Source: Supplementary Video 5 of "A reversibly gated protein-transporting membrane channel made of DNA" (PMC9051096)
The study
The authors build a large square channel from DNA origami, with a hinged lid meant to be opened by single-stranded DNA keys and closed by reverse keys. Cholesterol anchors are added for attachment to lipid membranes. They test the channel on giant unilamellar vesicles (GUVs, POPC lipid); there are no cells.

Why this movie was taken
It is the open-lid condition (LGC-O, with cholesterol) of a dye assay; companion movies show closed-lid, re-closed and no-cholesterol versions. Red is Atto633, a small membrane-impermeable dye put in the solution outside the vesicles (about 2 µM); green is the Cy3-labelled DNA channel (about 20 nM). Single merged confocal view, 40x objective, 32 °C. The printed clock (hh:mm) runs from 00:00 to 03:00 in 13 frames, about 15 min apart if evenly spaced. A scale bar is drawn but its length is not stated for the movie. It is not stated whether key was added before the first frame.

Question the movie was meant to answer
Over 3 h, does the red signal inside the vesicles change or not, in which vesicles, and where is the green signal relative to them?

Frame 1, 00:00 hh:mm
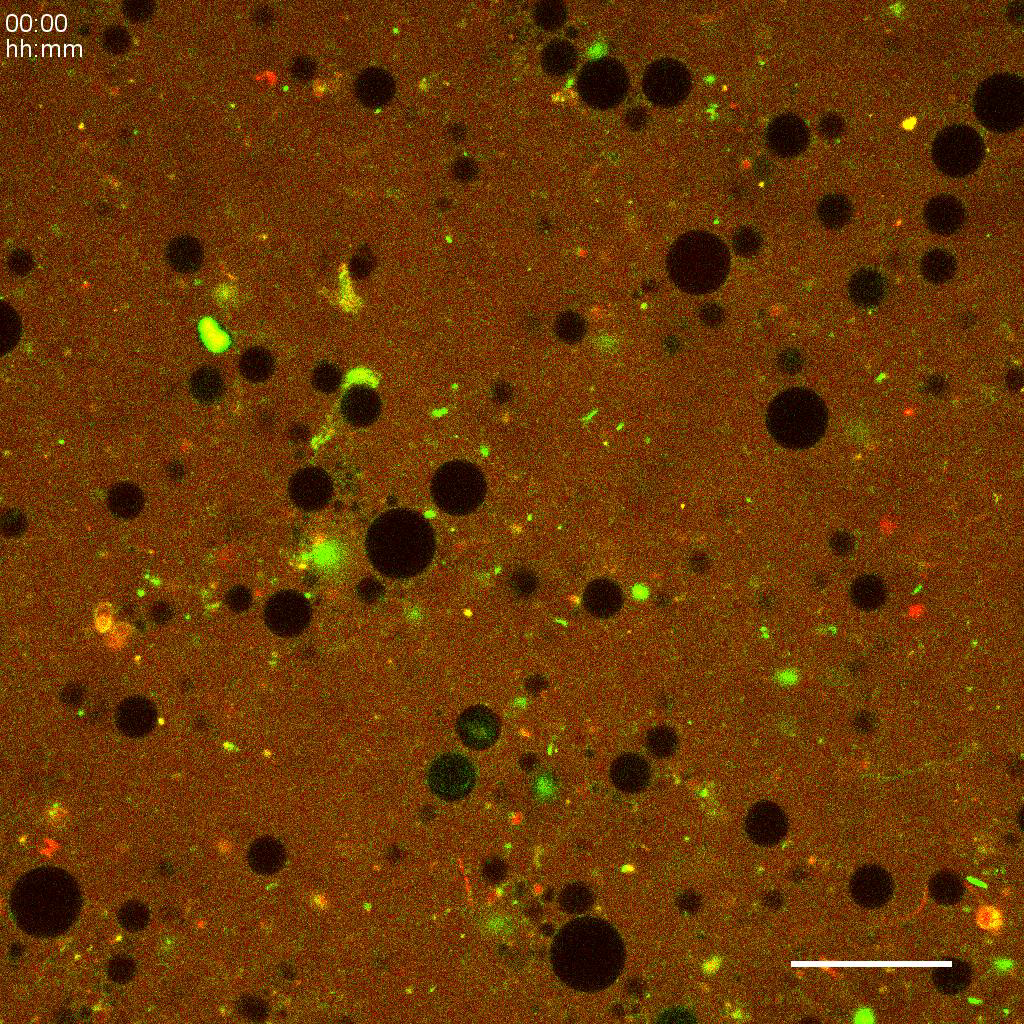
Each vesicle here is a sac of solution enclosed by a POPC bilayer, which a charged, water-soluble dye such as Atto633 should hardly cross. The DNA channel is meant to change that: its cholesterol anchors would hold it in the bilayer, and with the lid open its wide pore would let dye diffuse down its gradient into the lumen. Atto633 outside is therefore a one-way test of permeability, and a vesicle that fills must have a conducting channel, a leak or a membrane defect.

At the clock's start the vesicles are still sealed to the dye. Atto633 fills the surrounding solution, while the lumens of all the large vesicles are nearly empty of it. The smallest look less dark, probably because the optical section includes dye above and below them, so they are poor evidence of entry.

The Cy3-labelled channel is spread through the solution and also gathered in bright clumps and short rods, probably aggregated origami, some touching vesicles. Most membranes show no continuous Cy3 rim, so any inserted channels are too sparse to see here. Two neighbouring vesicles carry Cy3 signal across their discs yet exclude Atto633; this could be channel on the membrane above or below focus, or material inside, but it has not yet made them visibly permeable.

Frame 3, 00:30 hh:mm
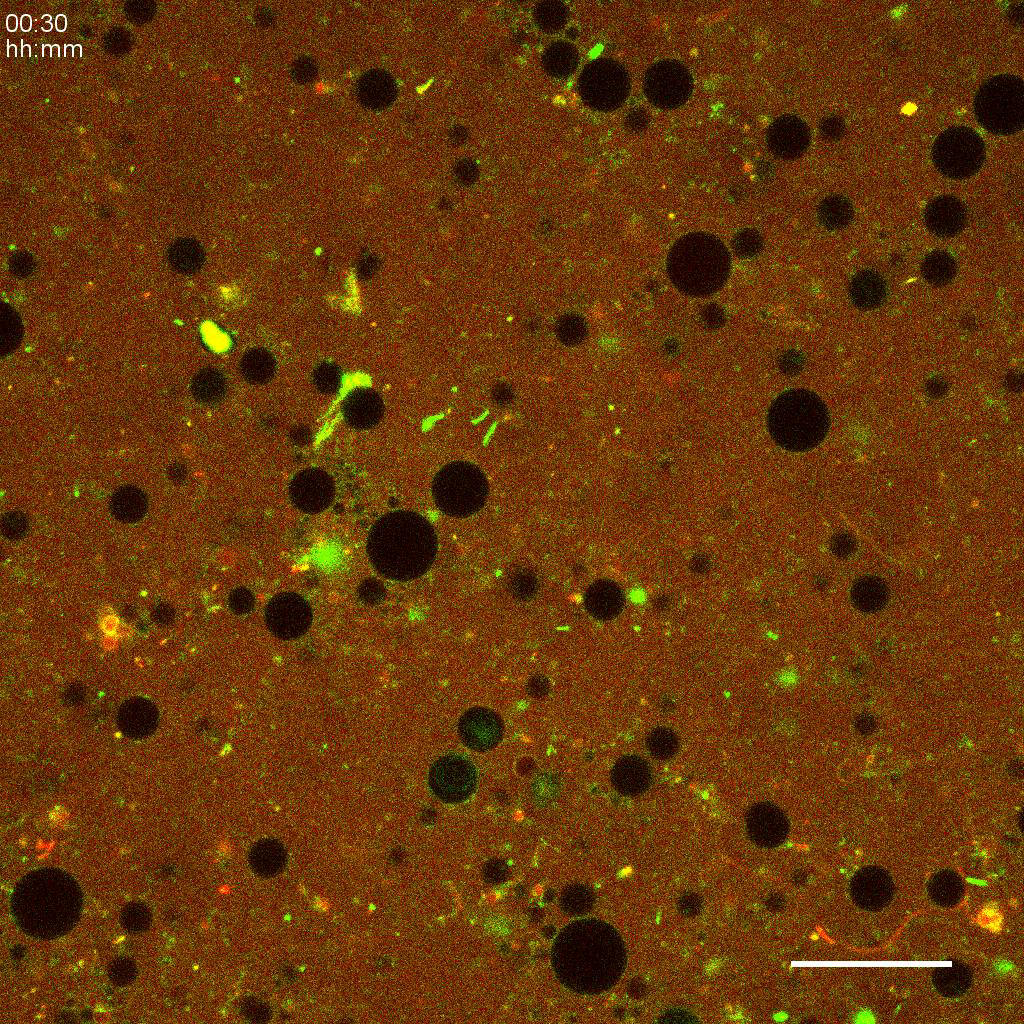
Dye entry has probably begun, but in only one clear case. A small vesicle beside the two Cy3-bearing ones was dark at the start, turned faintly red with Atto633 by 00:15, and is redder at 00:30. Its lumen gains Atto633 with little Cy3, so the small dye seems to be passing while free channel stays out. That argues against rupture or out-of-focus light, and fits a conducting channel or a small leak. A small lumen also needs fewer dye molecules to fill, so a single vesicle cannot separate these two causes.

The large vesicles still exclude Atto633 and keep their size, so their bilayers remain intact. Most probably have few or no working channels yet, because insertion of such a large, charged structure is likely the slow step.

One Cy3-bearing vesicle now shows a clearer Cy3 rim, suggesting channel bound at its membrane, yet it stays dark: binding alone does not make a pore. Cy3 aggregates beside another vesicle have lengthened into strands, also without dye entry.

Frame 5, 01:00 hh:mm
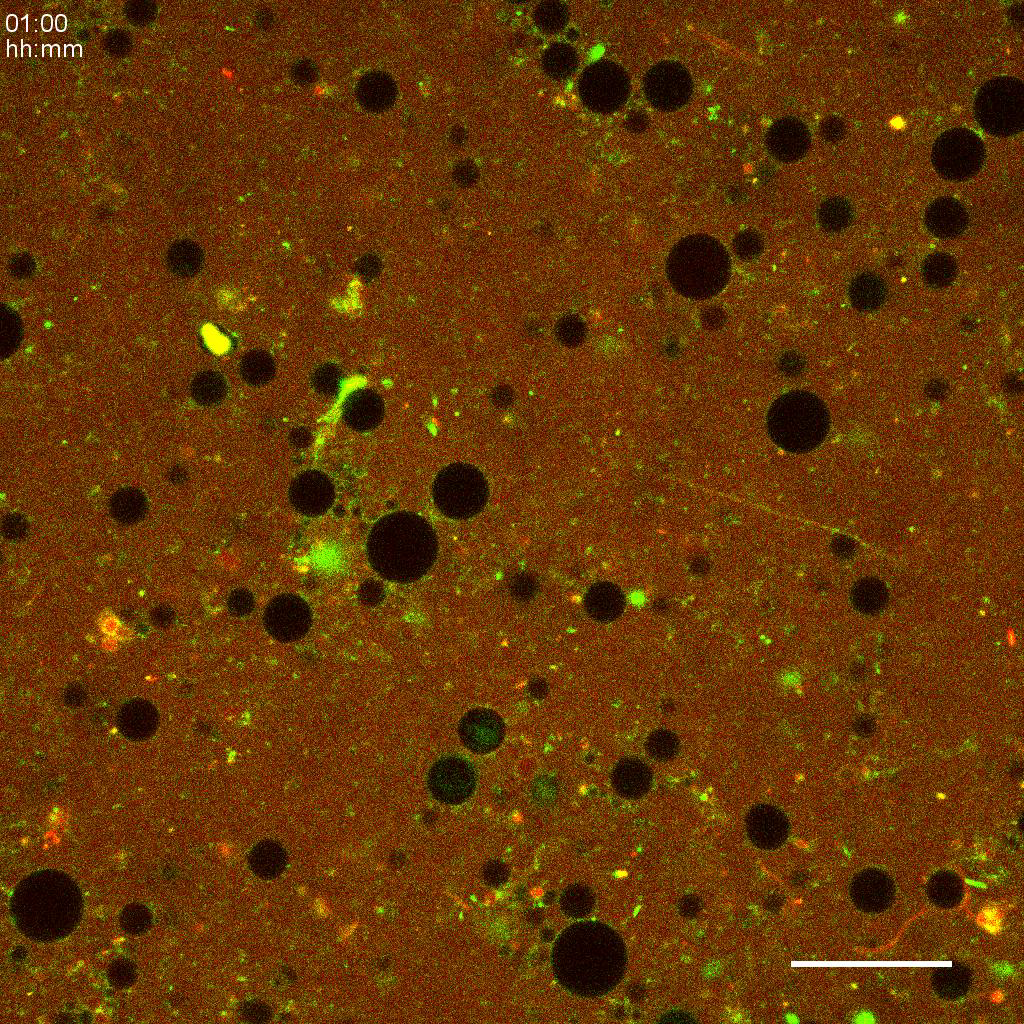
Atto633 entry continues, but only in a few small vesicles. The first filler rose only to about two thirds of the outside Atto633 level by 00:30, then reached it by 00:45 and has stayed there, so dye has equilibrated through a path that opened wider or was joined by another. Its lumen gained Cy3 in the same step, to roughly half the outside level, and a faint Cy3 rim now outlines it. Either some Cy3 material came in or part of that signal is Atto633 spilling into Cy3 detection, so the path cannot be called dye-only. A second small vesicle, beside one of the largest ones, has turned from dark to dull red. Staggered starts suggest that each vesicle waits for its own rare insertion or leak.

The slow early phase is odd for a fully open wide channel, which by rough estimate should fill a small lumen within minutes. A partly blocked pore or a small lipid defect may have come first. In similar tests of another DNA pore, filling spread over several frames was set aside as leaky bilayer (PMC6906287).

The large vesicles remain dark and unchanged in size. The Cy3-bearing vesicle keeps its rim, so binding there still comes without entry. Loose Cy3 rods have moved away, so many aggregates are not membrane-anchored.

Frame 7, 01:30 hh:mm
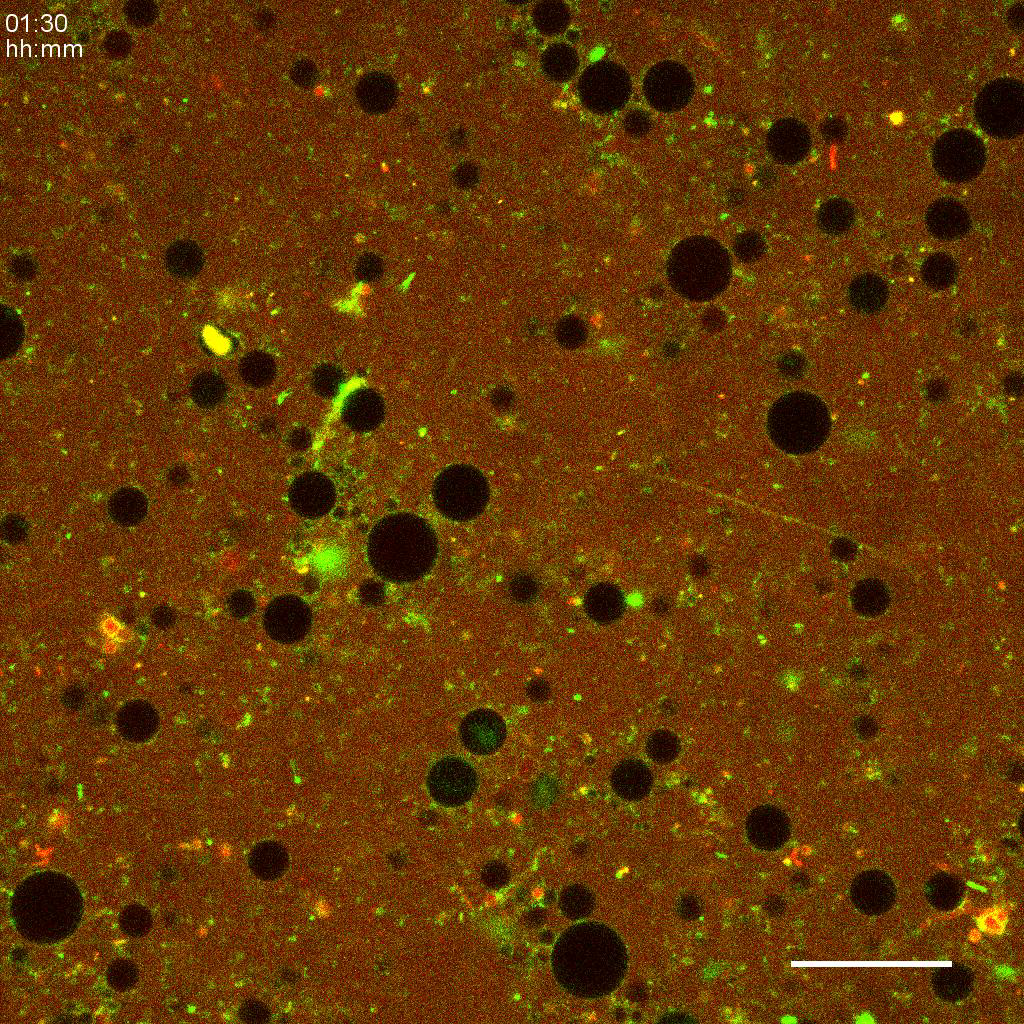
Dye entry remains rare, but one very large vesicle is probably starting to leak. The larger of the neighbouring central pair has risen from about 24% of the outside Atto633 level to 28%, a change too faint to see at normal brightness, while its partner and the other very large vesicles, apart from a smaller drift near the top, stay flat. A rise this slow fits a narrow defect or a mostly blocked pore rather than an open wide channel.

The first filler holds steady at the outside level, so its lumen has equilibrated. The second small vesicle, beside one of the largest, climbed to about 70% by 01:15 and then stopped. A small vesicle near a corner rose from about 40% to 50% by 01:30. Stalling short of equilibrium suggests a path that opens and closes again, or an intermittent one.

Cy3 channel gives faint, patchy edges on several large vesicles, slightly clearer than before, hinting that cholesterol anchors are slowly collecting channel on the bilayer. Most of these vesicles still exclude Atto633, so that channel is probably lying on the surface rather than spanning the membrane. The two Cy3-bearing vesicles also stay dark, and the Cy3 across their discs has faded since the start. With the lid meant to be open, insertion remains the likeliest bottleneck, but this movie cannot show lid state directly.

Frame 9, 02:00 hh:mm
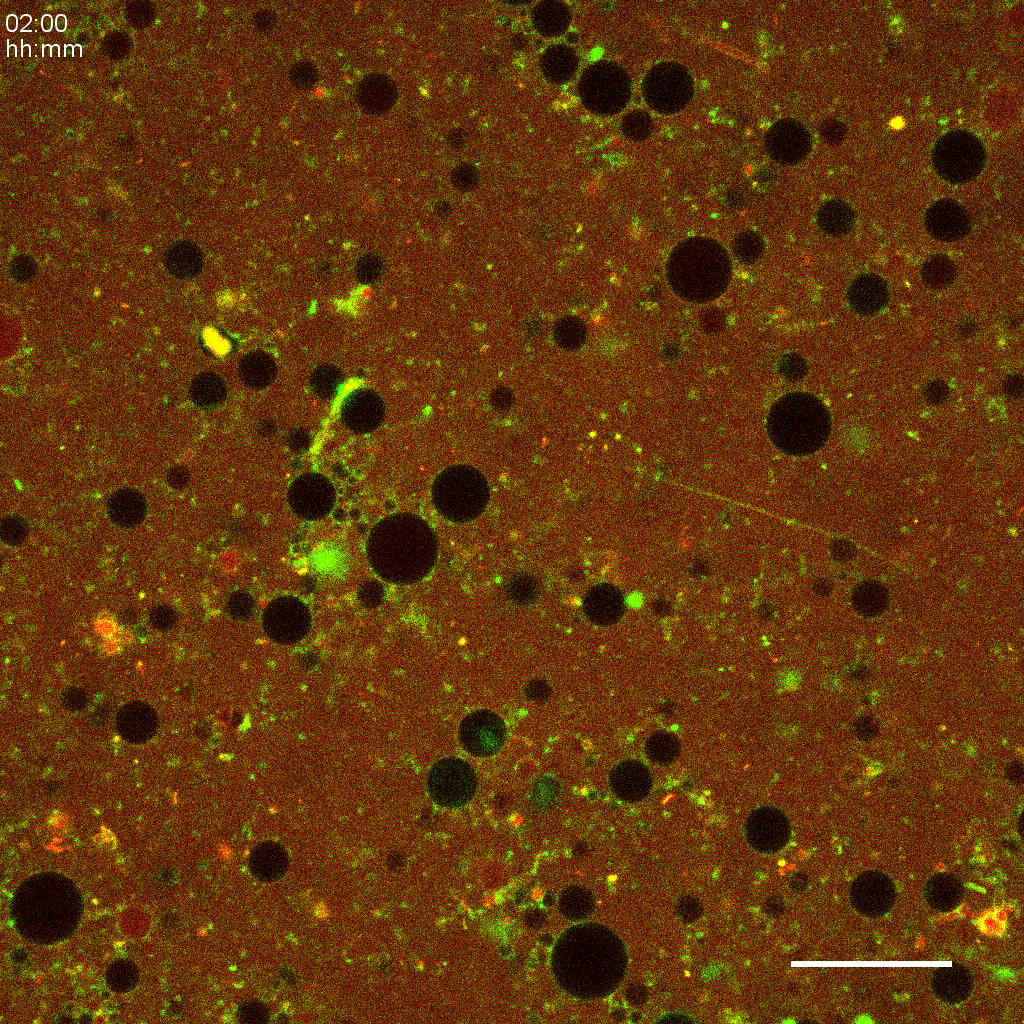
Dye entry has now reached large vesicles, and it is abrupt. A large vesicle at the field's edge, dark at 01:30, had equilibrated with outside Atto633 by 01:45 and stays so now. Another edge vesicle and three smaller ones stayed dark until 01:45, then filled by 02:00. Flow this fast fits one or more wide open paths, so the slow, restricted path suggested earlier does not apply to every vesicle. For another DNA pore on giant vesicles, filling within a single 10 min frame was likewise taken as the mark of a pore (PMC6906287). A few others, including one beside dark neighbours in the large group, are only slightly redder, so their paths probably opened later, conduct less or closed again.

The filled lumens keep round outlines, so these vesicles have not burst. Their Cy3 signal jumps in the same step as Atto633, to about half the outside level or more. Some of this may be Atto633 spilling into Cy3 detection; otherwise channel or free Cy3 strands entered too, so selectivity for the small dye is not shown and a lipid defect remains possible. Most vesicles still exclude dye, as expected if rare, independent insertion limits entry. The fillers had no stronger Cy3 rim than some vesicles that stay dark, and the two Cy3-bearing vesicles remain dark, so visible Cy3 does not predict permeability.

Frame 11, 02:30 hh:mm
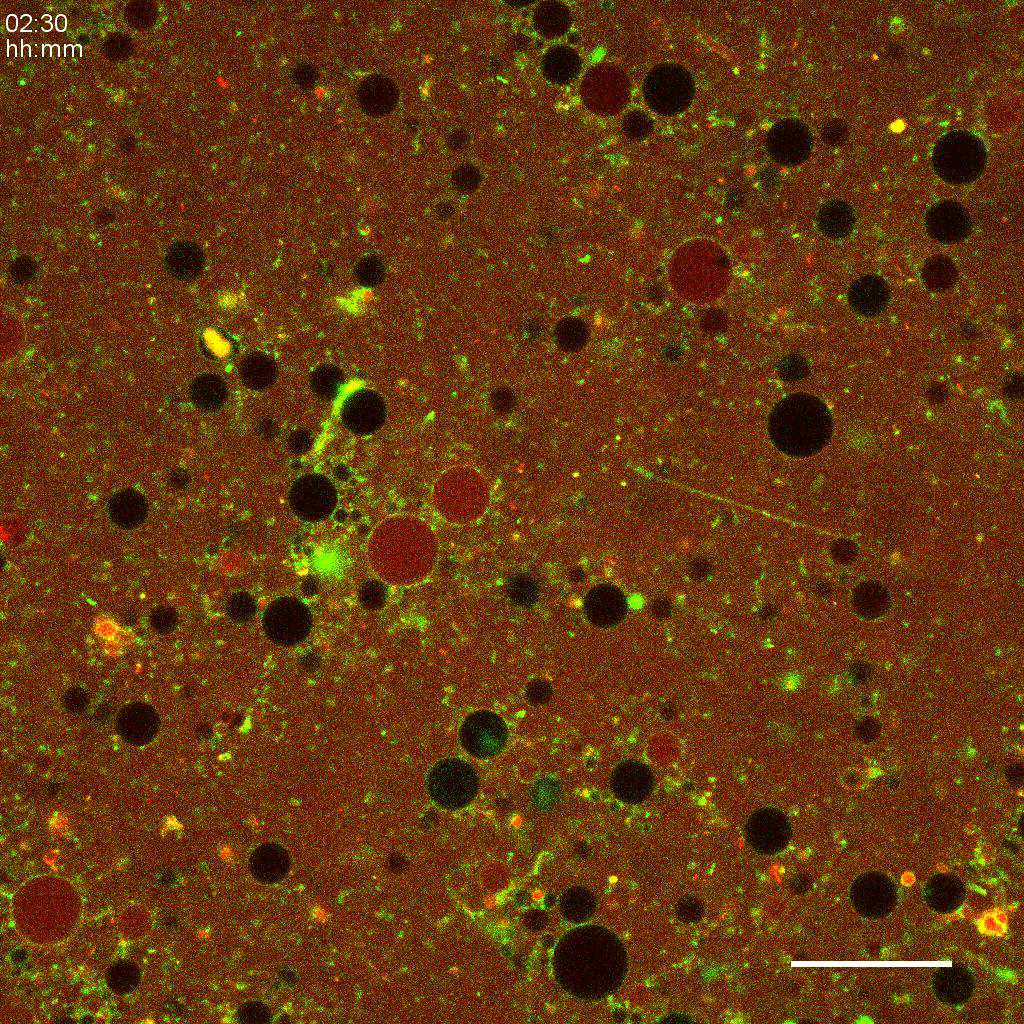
Dye entry has spread further, now to several of the largest vesicles, one by one. By 02:15 one of a neighbouring central pair had equilibrated with outside Atto633, while its larger partner had jumped from about 30% to 70%; by 02:30 both match the outside. The larger partner had been gaining dye very slowly beforehand, so its narrow leak probably gave way to, or was joined by, a much wider path. Its roughly double volume would also make it fill more slowly. Two more large vesicles, nearly dark at 02:15, are filled now, and one in the upper cluster is partly filled while its neighbours stay dark.

Such all-or-little contrast suggests independent gain of one or a few wide paths per vesicle, rather than general bilayer weakening. Vesicles that were only slightly redder at 02:00 have mostly stalled below half-filled, as if their paths had closed. Filled vesicles stay round, which argues against bursting, but Cy3 signal in their lumens rises with the dye to about a third to a half of the outside level. Spill-over of Atto633 could supply part of that, so size selection is unproven.

Several fillers show a thin Cy3 rim, but a rim is also easier to separate from a lumen that has brightened, and some sealed vesicles carry one as strong. The Cy3-bearing pair still exclude dye, so bound channel need not conduct.

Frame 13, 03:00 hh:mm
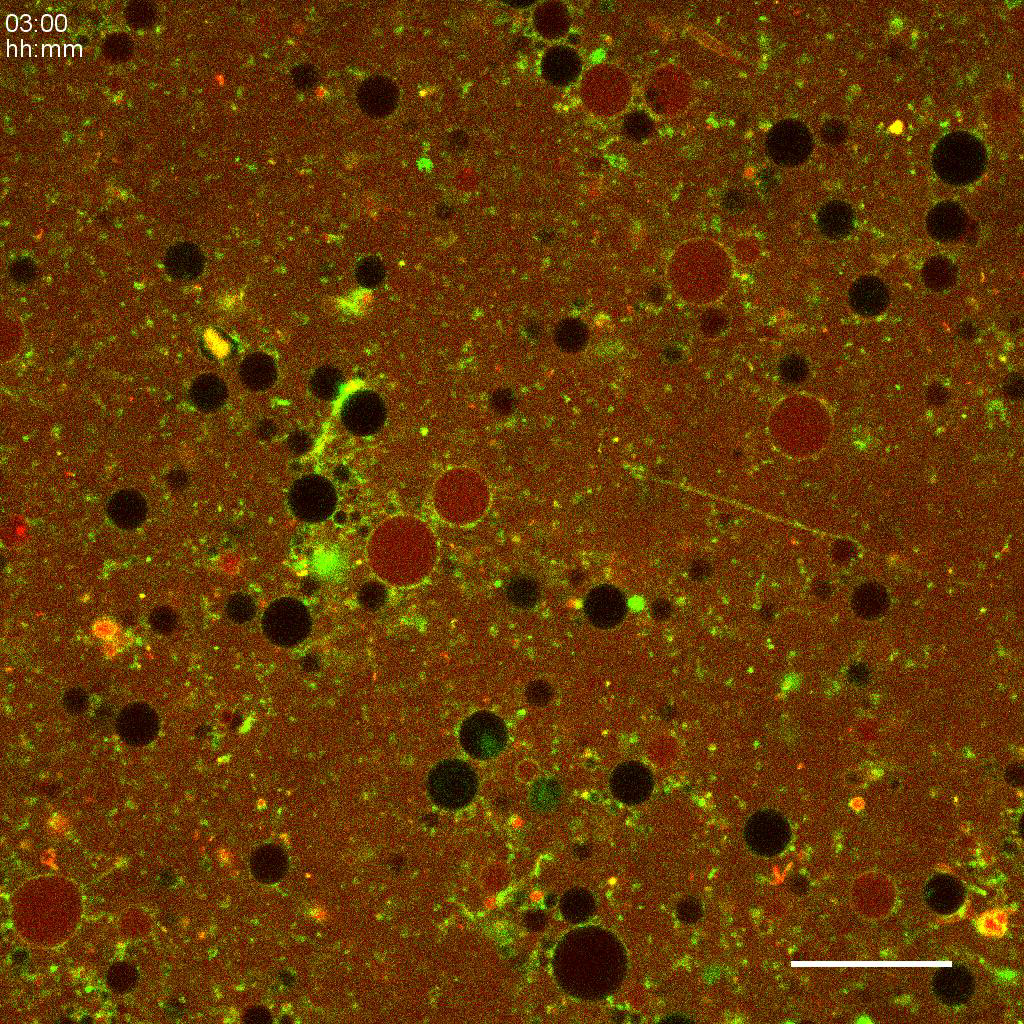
Dye entry has continued one vesicle at a time and has now reached most of the very largest. A large isolated vesicle still empty at 02:30 had equilibrated with outside Atto633 by 02:45 and stayed there. Another in the upper cluster and a mid-sized one near the lower edge were dark until 02:45, then filled by 03:00. Going from sealed to equilibrated within one interval fits a wide conducting path opening after a long wait. The largest vesicle of all, near the lower edge, is different: it has crept from under 30% to about 42% over 45 min, so a narrower leak probably serves it. The cluster's earlier filler took two intervals.

Filled vesicles keep their size and shape, which argues against rupture. Cy3 signal in their lumens stays at roughly half the outside level, without clumps, so large aggregates have not flooded in, although smaller Cy3 material may have. Their thin Cy3 rims stand out partly because the lumen is now bright; a large vesicle that is still sealed has a rim about as strong. The Cy3-bearing pair also remain dark. Visible Cy3 therefore still does not predict permeability.

After 3 h eight of the ten largest measured vesicles are filled, but only 4 of 33 mid-sized ones, so a slow opening step, probably insertion, still limits most of the population. Whether the open lid is responsible rests on the companion movies.

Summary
The POPC bilayer keeps charged Atto633 out of the vesicle lumen, so a lumen that fills reports a path through the membrane. The DNA channel is designed to supply one: cholesterol anchors hold it in the bilayer, and an open lid should let dye diffuse inward. At 00:00 the large vesicles were empty of dye. Over the next 90 min only a few small vesicles gained Atto633, one very large vesicle began a faint, slow rise, and Cy3 edges became faintly visible on some membranes. From 01:45 large vesicles filled one by one: first at the field's edge, then by 02:30 the central pair and others, and by 03:00 several more. Most went from nearly empty to the outside level within 15–30 min, while neighbours stayed dark. Others stalled part-filled. Filled vesicles kept their shape, arguing against rupture, but Cy3 signal in their lumens rose with the dye to roughly half the outside level; Atto633 spill-over may explain part. Rare, independent channel insertion is the likeliest control, although lipid defects remain possible.

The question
Atto633 rises inside some vesicles: a few small ones by 01:00, and large ones between 01:45 and 03:00. By 03:00 eight of the ten largest measured vesicles have filled, one has reached about 42% and one is sealed; of 33 mid-sized ones, 4 filled. Cy3 channel lies mainly outside, in solution and in aggregates that become more numerous, as thin rims on filled and unfilled vesicles, and perhaps partly inside filled lumens. Two vesicles carry Cy3 across their discs yet stay dark. The movie answers the dye question clearly (compare 00:00, 01:30, 02:30 and 03:00), but Cy3 location only partly. It cannot alone show that the open lid causes entry. In the companion closed-lid and re-closed movies, none of 36 and 45 initially dark vesicles filled in 3 h, although the closed-lid membranes gained stronger Cy3 rims. That supports lid dependence and shows that bound channel need not conduct; each is one field.

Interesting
1. The largest vesicles fill far more often than mid-sized ones, more than their area alone would predict by rough estimate. Dye influx through another DNA pore also scaled with vesicle area (PMC5036142), and a third inserted slightly more often in larger liposomes (PMC6906287). Large bilayers could also be tenser or more defect-prone. Moderately sure, from few vesicles. Test: plot filling time against diameter over many fields, with and without cholesterol.

2. Filling accelerates after about 90 min instead of starting at a steady rate. With another DNA pore, adsorption to giant vesicles was immediate and perforation followed after a lag (PMC5036142). Channel may need to accumulate, reorient or cooperate; ageing or light damage could also weaken the bilayer. Fairly sure of the delay, unsure of its cause. Test: vary channel concentration and pre-incubation, add dye late, and image unilluminated fields.

3. The Cy3-bearing pair stays sealed for 3 h while the Cy3 across their discs fades by about a third. Its channel may lie flat or in clumps, face an extra bilayer, or be trapped inside and bleaching. Sure of dye exclusion, unsure where the Cy3 sits. Test: z-stacks with a lipid dye, nuclease added outside to see whether the Cy3 is accessible, and single-vesicle bleaching.

4. Several vesicles stall at about 40–70% of outside Atto633, so their paths probably closed, whereas the full fillers also gain Cy3 signal. Test: image Atto633 without Cy3 to measure spill-over, and add a large dextran to size the path.

